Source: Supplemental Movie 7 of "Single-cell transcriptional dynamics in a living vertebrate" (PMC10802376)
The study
The authors build transgenic zebrafish, light sheet microscopy and image analysis to measure transcription of the segmentation clock gene her1 live in single cells of embryos during somitogenesis, using MS2-MCP labelling of nascent RNA.

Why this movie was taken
It shows the reference axis used to give each cell a position along the body. It is a single-panel 3D rendering of the somite, presomitic mesoderm and tailbud region, opening with a title card. Nuclei (the imaging line carries h2b-mScarlet) are in the magma colour map, dark purple to pale yellow with increasing brightness; no transcription signal is displayed. White spheres are not biological: they mark the axis, from the last formed somite to the tailbud tip, roughly following the notochord, placed by hand every 50 time points and spline-interpolated in space and time. No perturbation is described. Volumes were acquired every 1 min at 28 °C; some time points were lost. Clock in minutes at top left; the last frame reads 140 min. Scale bar 100 µm.

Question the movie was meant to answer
Where does the defined anterior-posterior axis lie in the tissue, and how do its position, shape and length compare with the tissue over time?

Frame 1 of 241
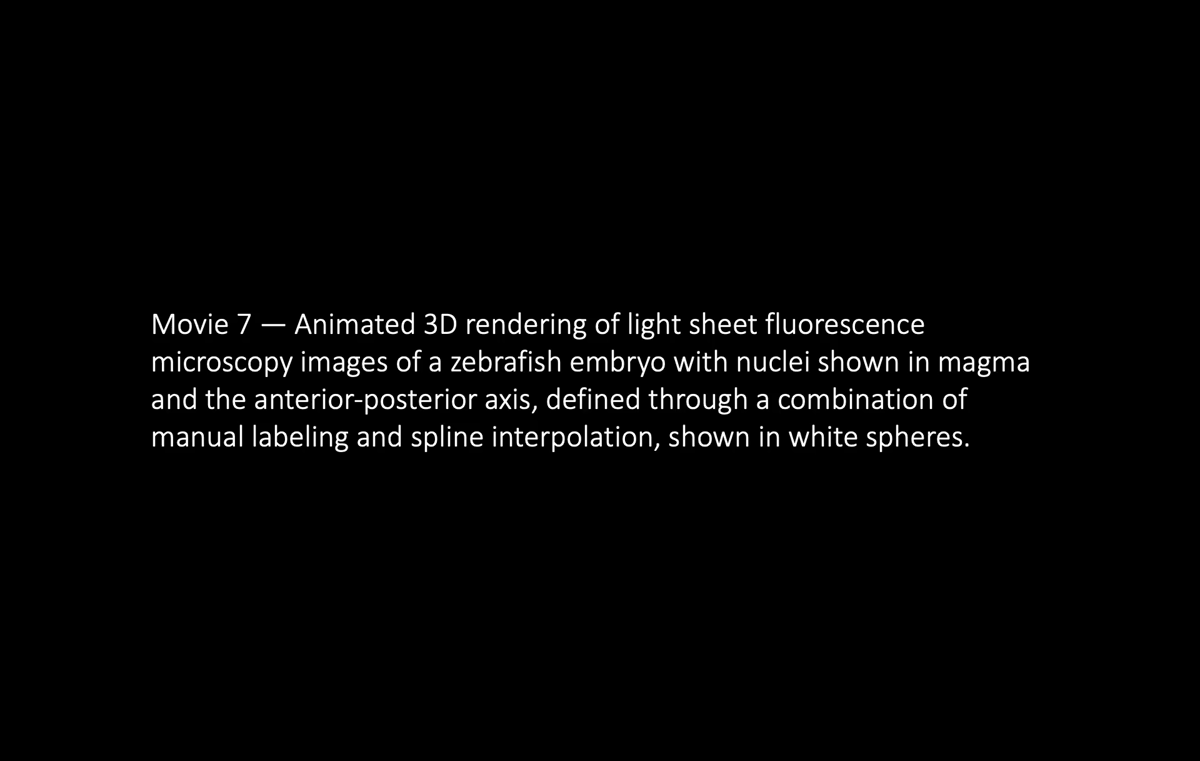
The system is the posterior body of a zebrafish embryo during somitogenesis. Progenitors in the tailbud supply the presomitic mesoderm, two strips of mesenchymal cells flanking the notochord and neural tube, and the anterior end of each strip is cut into epithelial somites, in zebrafish about every half hour at 28 °C. From other work, each presomitic cell runs a segmentation clock: Her1 and Her7 proteins repress their own genes after a delay, Delta-Notch signalling keeps neighbours in step, and oscillations slow toward the anterior as posterior Wnt and FGF signalling falls, producing waves that arrest where segments form.

A cell's clock behaviour therefore depends on where it lies between tailbud and last somite, yet that ruler itself moves: the tail extends and curves around the yolk while the newest somite boundary steps posteriorly. The experiment will test whether a hand-placed, interpolated axis follows this changing tissue. H2B-mScarlet marks chromatin, so it will report nuclear position, packing and division, but not her1 transcription.

The embryo's present state cannot be judged, because this frame is only the title card; no nuclei, somites or axis are visible yet, and the starting stage and axis length must wait for the first rendered volume.

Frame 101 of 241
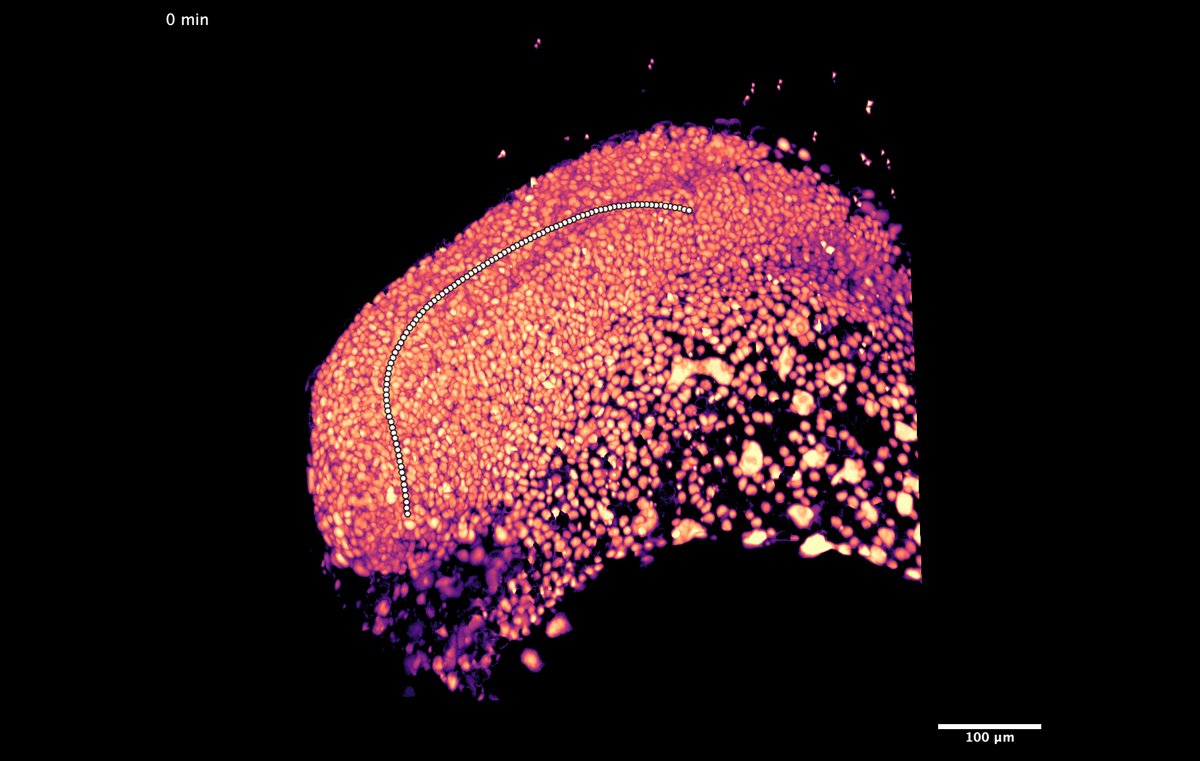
The embryo is in mid-extension, its posterior body still wrapped around the yolk, so the path from somite to tailbud is curved. Densely packed nuclei form a thick arched band that is cut off by the imaging volume at the presumed anterior end and closes into a rounded tailbud at the other. The hand-placed axis follows this arch, bends sharply near the tailbud and runs roughly 500 µm in projection, stopping some 50 µm short of the dense tissue's outer edge. It tracks the embryo's midline curve, while the presomitic cells that it indexes probably lie mainly in the crowded flank beside it.

Toward the yolk, nuclei become sparse; the rounded ones probably belong to lateral mesoderm or covering epithelium, and the very large, bright, irregular ones to the yolk syncytial layer.

Somite boundaries are not resolved clearly enough to confirm the anterior endpoint independently. This is the 0 min baseline, so growth cannot yet be judged.

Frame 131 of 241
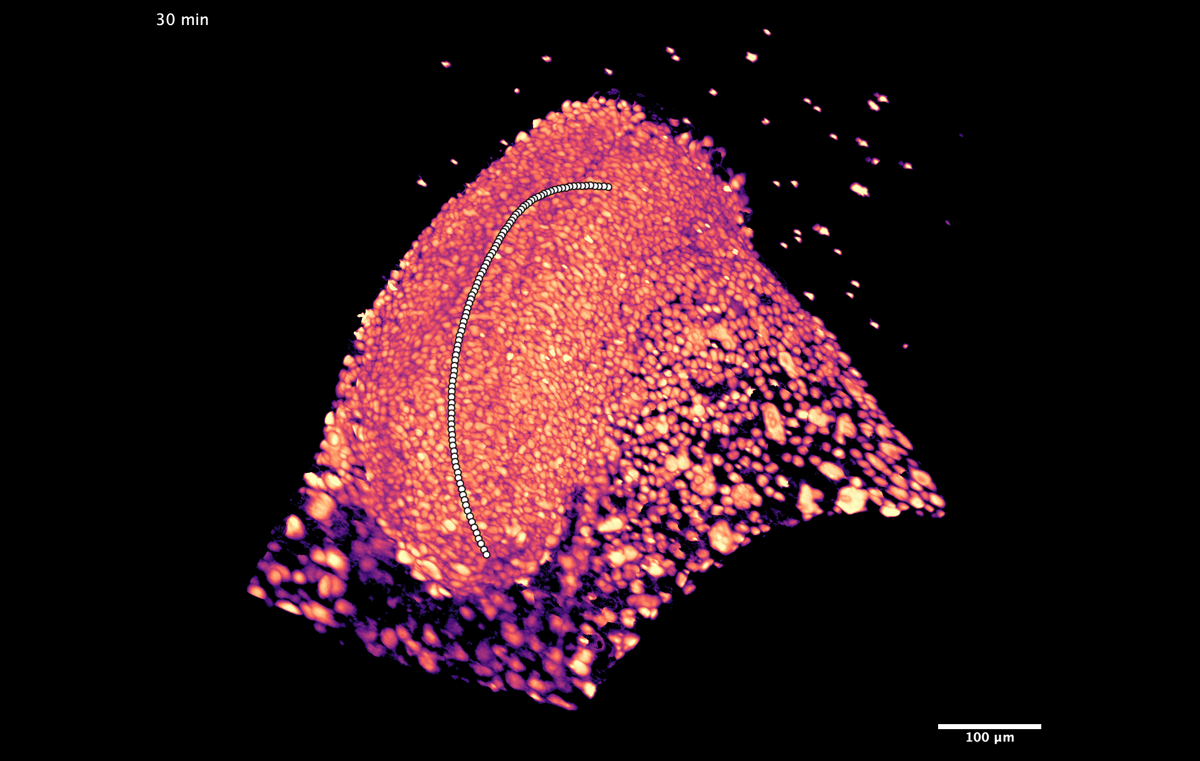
Over these 30 minutes, about one somite period for zebrafish at 28 °C, the embryo has probably extended its posterior end and released about one segment anteriorly, but neither step is resolved here. The tailbud, yolk-side nuclei and cut faces of the volume turn together, so most of the apparent reshaping is a rotating viewpoint. The drop in the axis's projected length from roughly 500 to 450 µm is therefore no evidence of presomitic shortening.

The turned view shows the tailbud as a blunt, densely nucleated end resting on a sparse sheet of larger nuclei on both sides, so it has probably not yet lifted free of the yolk. Crowded nuclei flank the axis, with a compact bright band on one side, which fits a midline reference beside paraxial mesoderm. The axis still follows the body's curve and stops about 40 µm short of the tailbud margin. The sharp posterior bend noted at 0 min was partly projection, since that stretch now curves gently.

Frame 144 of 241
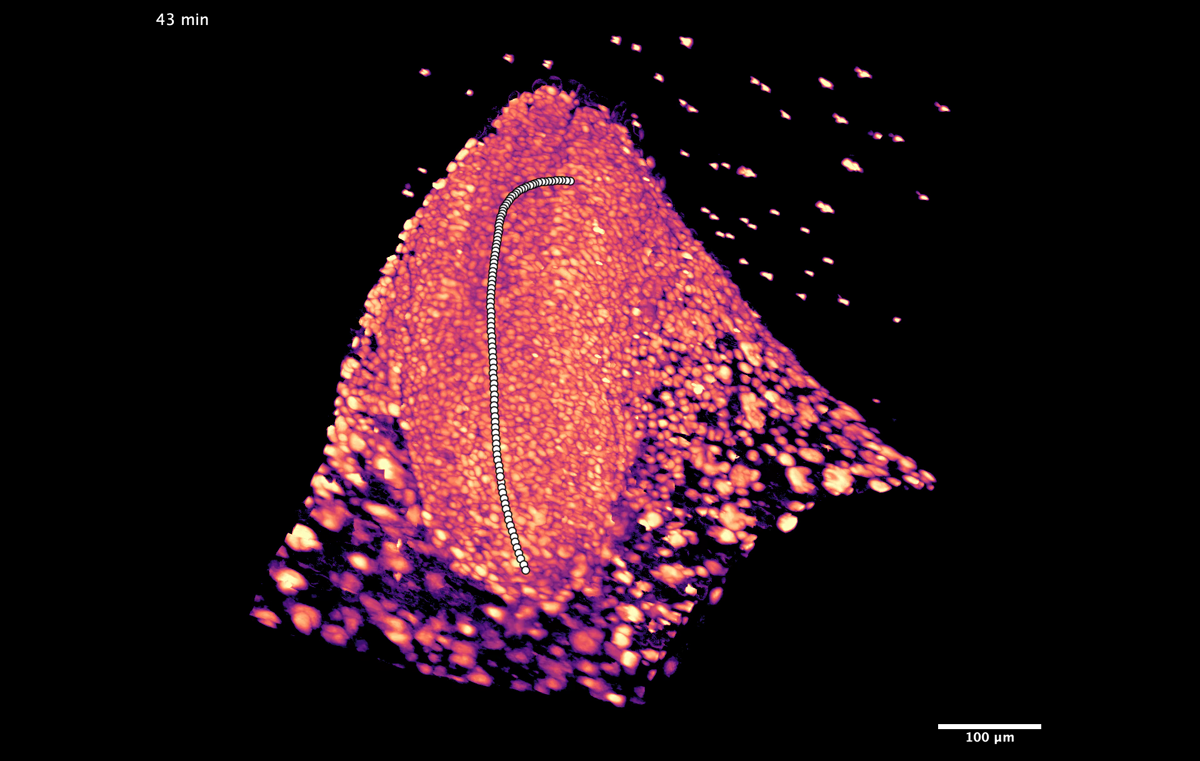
The presomitic mesoderm probably changed little in length over these 13 minutes, about half a somite period in zebrafish at 28 °C. The axis's projected path falls only from about 450 to 435 µm, and rotation of the view can account for that, or hide a modest change.

The turn brings the embryo closer to face-on and exposes both margins of the posterior body. Dark clefts separate its crowded core from sparse tissue on each side. The axis now lies nearer the middle, with a dimmer strip along its anterior part and a bright, dense band beside it. These are probably axial tissue and one strip of paraxial mesoderm, which supports the midline reading, though deeper notochord cells cannot be identified.

Most of the axis looks straighter, while its presumed anterior end hooks more sharply sideways. The hook tightens steadily as the view turns, so it probably reflects the body curving in depth around the yolk rather than a kinking notochord. The posterior endpoint stays some 35 to 40 µm inside the tailbud margin.

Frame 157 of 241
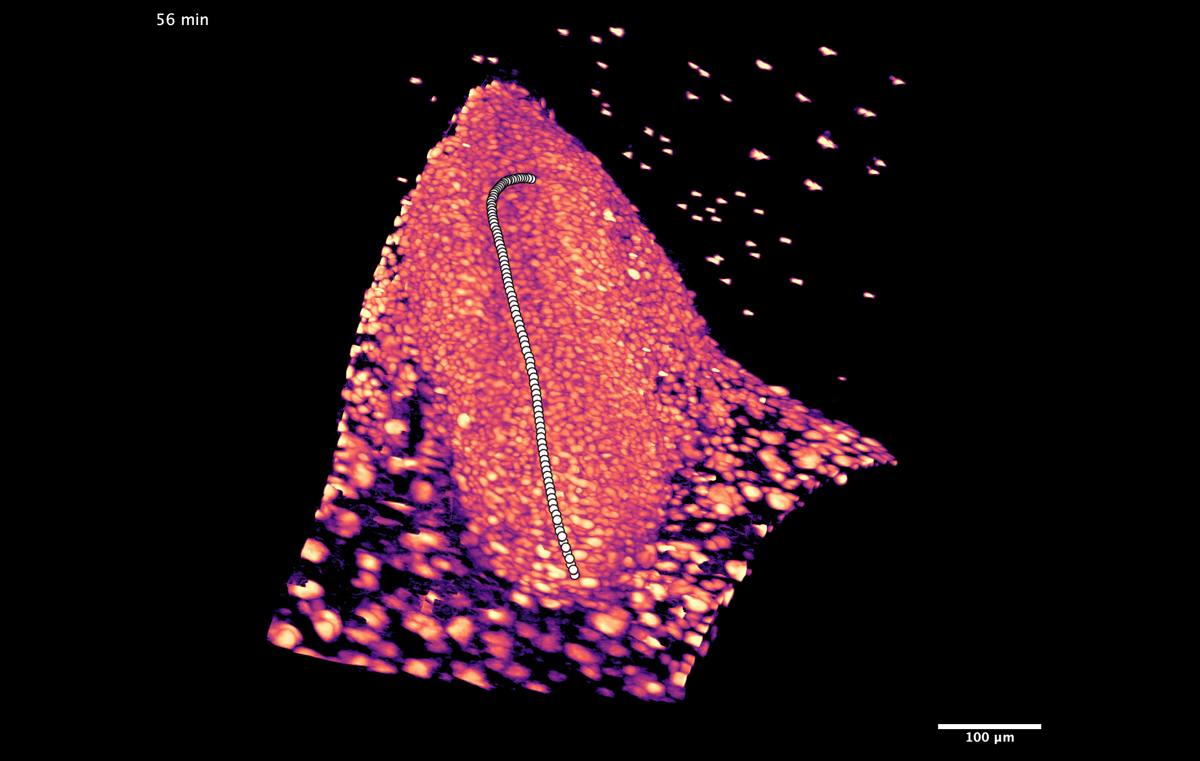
The embryo's flank tissue is sliding tailward, but its axis shows no net growth. In a companion fixed-view rendering of this embryo, mid-flank nuclei move roughly 35–40 µm toward the tail along the body's arch between 30 and 56 min; how much is axial extension and how much the embryo shifting as a whole is not clear. In this turning view the projected path is about 425–430 µm against 435 µm before, a loss that viewpoint alone could explain. Extension also need not lengthen this axis, because each new segment should move its anterior end tailward. At the presumed anterior end, the sideways hook shortens from roughly 65 to 45 µm as its spheres crowd and overlap, supporting curvature in depth around the yolk.

The tissue's left-right organisation is clearer. Brighter, crowded bands, probably the two strips of paraxial mesoderm, flank a dimmer anterior strip that probably contains axial tissue. The bands merge posteriorly into the tailbud, where progenitors would be less segregated by fate. The axis now runs nearly centrally into that end, stopping about 25 to 30 µm inside its margin.

Its last few spheres look set apart only because alternate ones are drawn behind them; all centres stay about 5.5 µm apart, so they give no sign of local tailbud stretching. No new somite boundary is resolved.

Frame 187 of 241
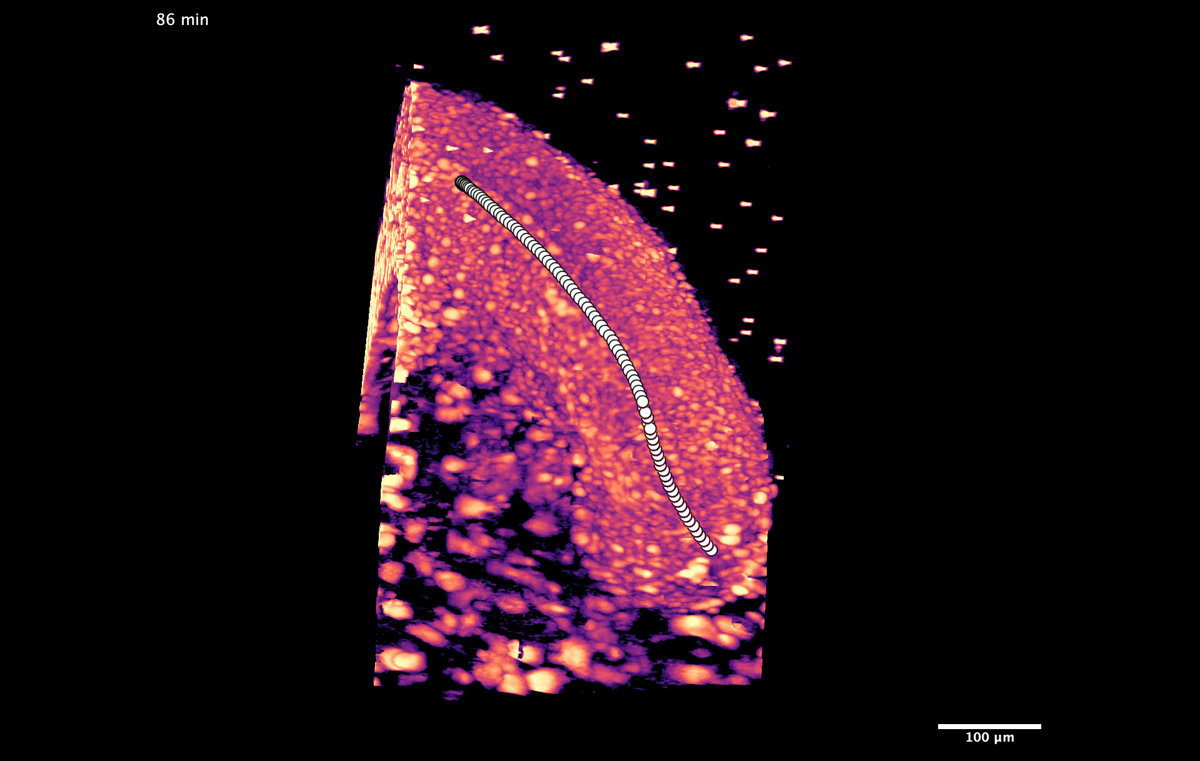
The posterior body kept moving tailward over these 30 minutes, about one somite period, though no new somite boundary or tailbud lift-off is visible. In a companion fixed-view rendering of this embryo, trunk and mid-flank nuclei shift about 40 µm along the arch in this interval, so real movement accompanies the turning view; it may combine axial extension with a shift of the whole embryo. The projected axis measures about 440 µm against 425–430 µm, a gain too small to separate from rotation.

The turn toward a side view exposes the body's convex curve over the yolk. The anterior hook collapses smoothly into stacked spheres, further evidence that it was curvature in depth. The axis now lies slightly yolkward of the dim anterior strip. If that strip is mainly neural tissue, this fits an axis placed deeper, near the notochord.

The fully exposed spheres have moved from the axis tip toward its middle. They probably mark where the arched axis comes nearest the viewer, since their separations are whole multiples of the regular spacing; neither the tailbud nor the axis is stretching there.

The gap between axis end and tailbud margin has widened from about 25–30 to 45–50 µm. The interpolated endpoint may lag the advancing tailbud, but tilt could produce the same change.

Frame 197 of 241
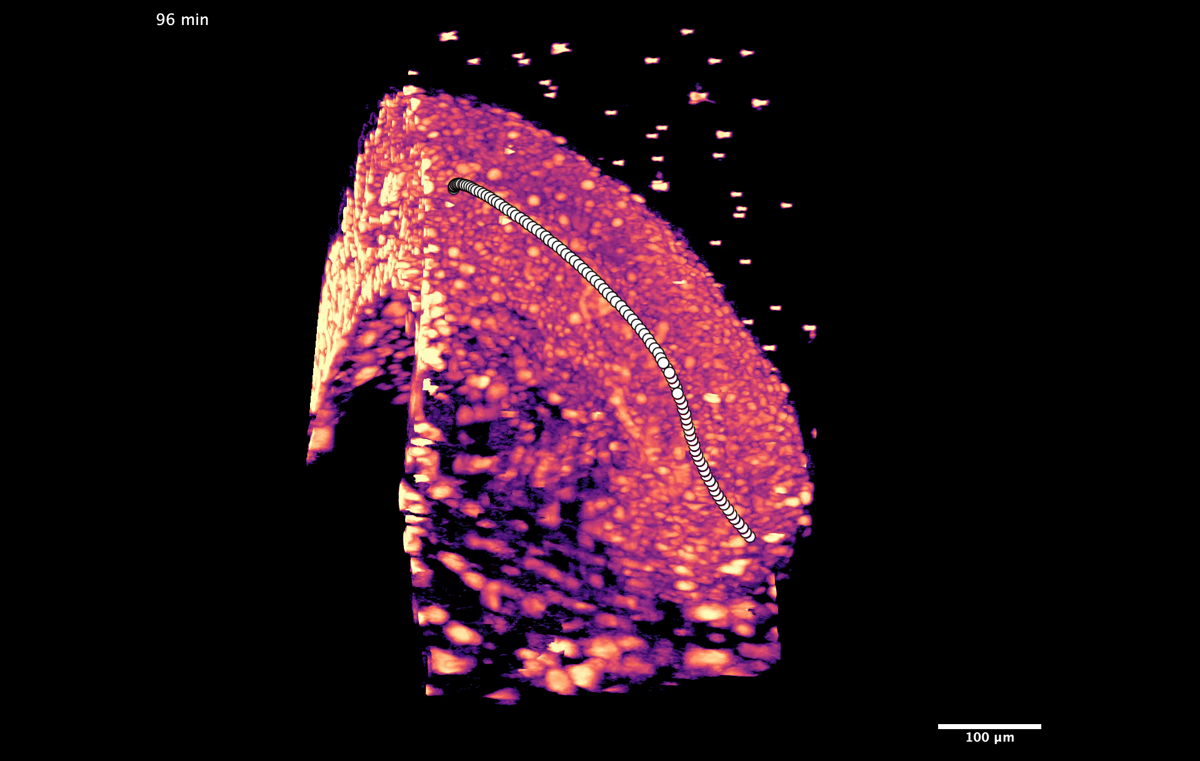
The posterior body probably extended by only a small amount in these 10 minutes, about a third of a somite period in zebrafish at 28 °C. The axis's projected path lengthens by roughly 20–30 µm, but continued rotation exposes more of the flank and cut face and can explain most of that gain.

At the presumed anterior end, the stacked spheres begin to open toward the opposite side from the earlier hook. The body therefore bends in depth there, as it would around the yolk, and this view has passed the line of that bend. The axis still runs smoothly beneath the convex surface and yolkward of the dimmer strip, consistent with a notochord-level path.

The axis end remains roughly 40–50 µm inside the tailbud margin. Because this gap stops widening, the earlier suggestion of a lagging endpoint is weakened. The fully exposed spheres shift slightly further anteriorly, as they would if the point of the arched axis nearest the viewer moves forward while the body turns. No new somite boundary is resolved.

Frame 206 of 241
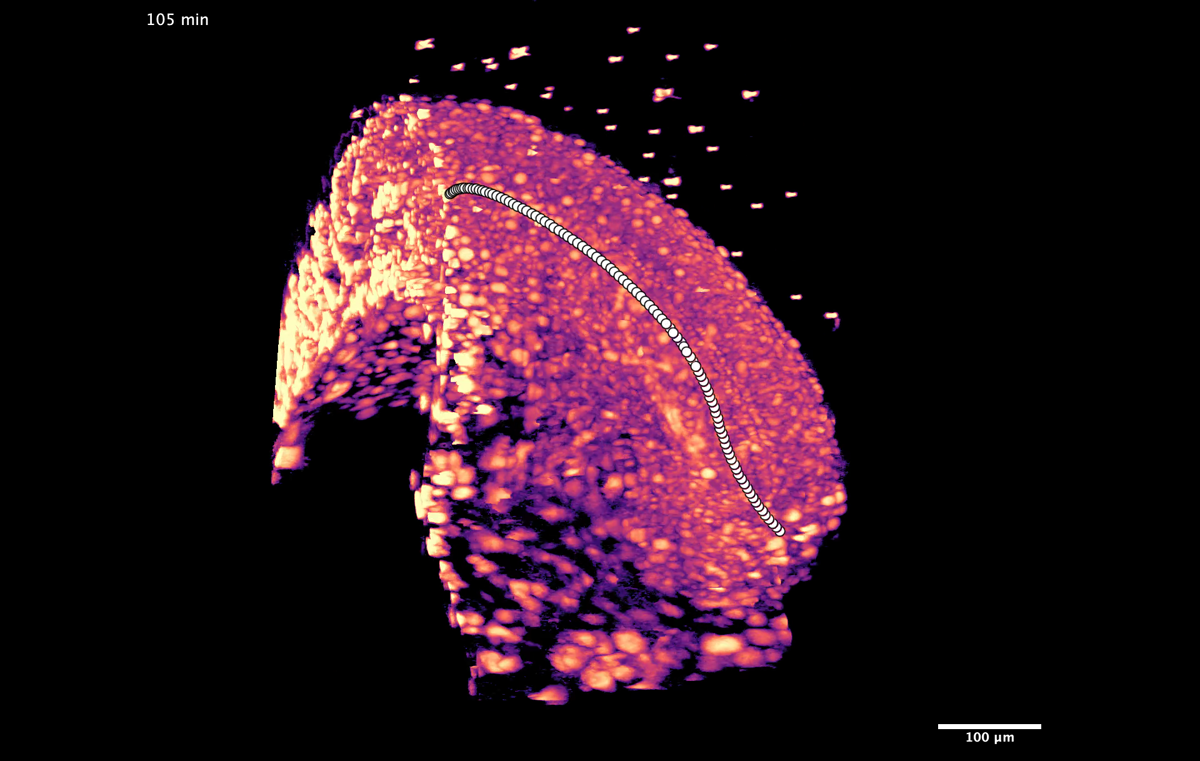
The posterior body probably extended only slightly over these 9 minutes, under a third of a somite period. The axis's projected path grows by about 15–20 µm, from roughly 465 to 485 µm, but the whole embryo is still turning, so this cannot be credited to tissue growth. A companion fixed-view rendering of this embryo agrees, with trunk nuclei shifting only about 10 µm from 86 to 105 min. The stacked anterior spheres unfold into a shallow arc, supporting the earlier reading of curvature in depth around the yolk.

The tailbud now overhangs the sparse yolk-side layer with a rounder profile. It may be starting to bulge free, but rotation could equally expose an overhang already there, and no clear separation is visible. The axis still ends about 50 µm inside the tailbud margin.

Posteriorly the axis has a gentle S-bend that the smoothly convex outer tissue does not share. The midline tissue might dip there, but hand placement or spline interpolation is a likelier cause. No new somite boundary is resolved.

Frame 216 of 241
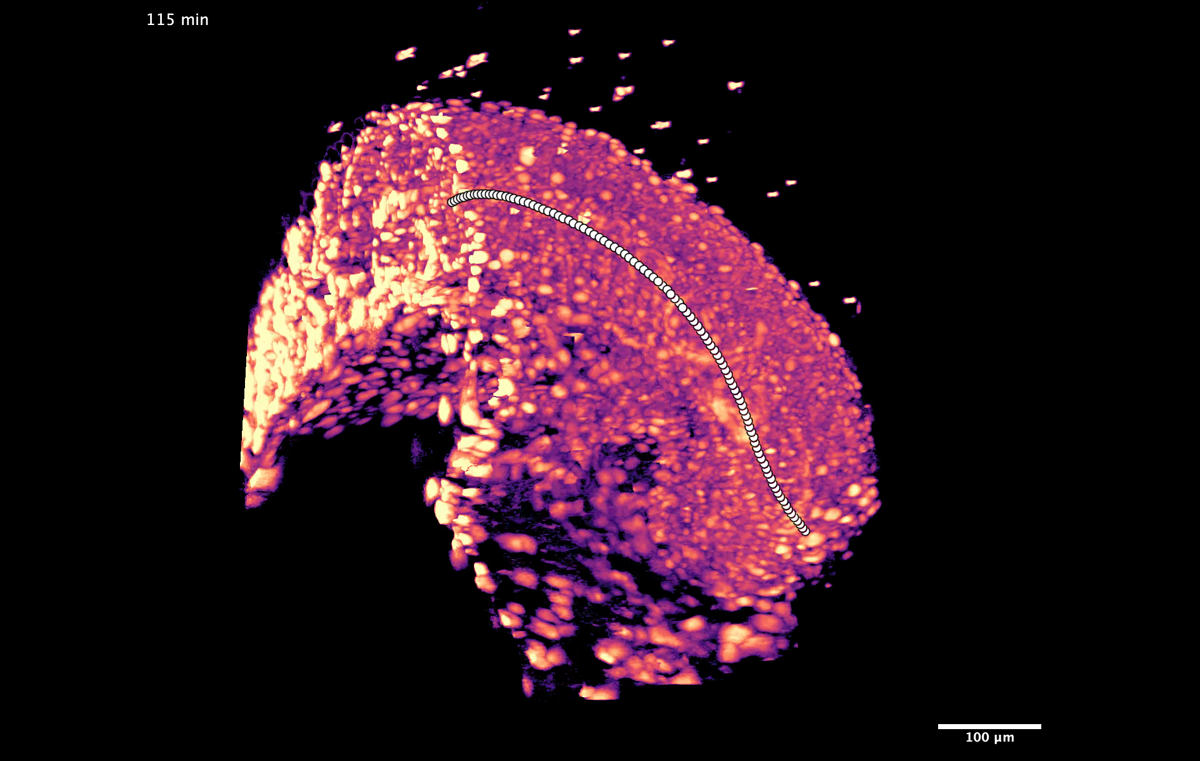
The posterior body probably extended by only a little in these 10 minutes. The axis's projected path grows from about 485 to 505 µm, but the far edge of the anterior cut face swings away from its near edge, so rotation can account for most of that gain.

This turn also reveals depth. A bright streak of flank tissue in the posterior half shifts about twice as far as the axis end and almost closes its 45 µm offset from the axis. The streak therefore lies nearer the viewer, with the axis deeper in the body, which supports a midline, near-notochord path.

The posterior S-bend softens while the outer tissue stays smoothly convex, arguing against a real dip in the midline. The axis still ends roughly 45–50 µm inside the tailbud margin.

A nucleus-poor pocket becomes clearer on the yolk side. It may be a gap in loose tissue; Kupffer's vesicle is less likely so far from the axis end. No new somite boundary or tailbud lift-off is resolved.

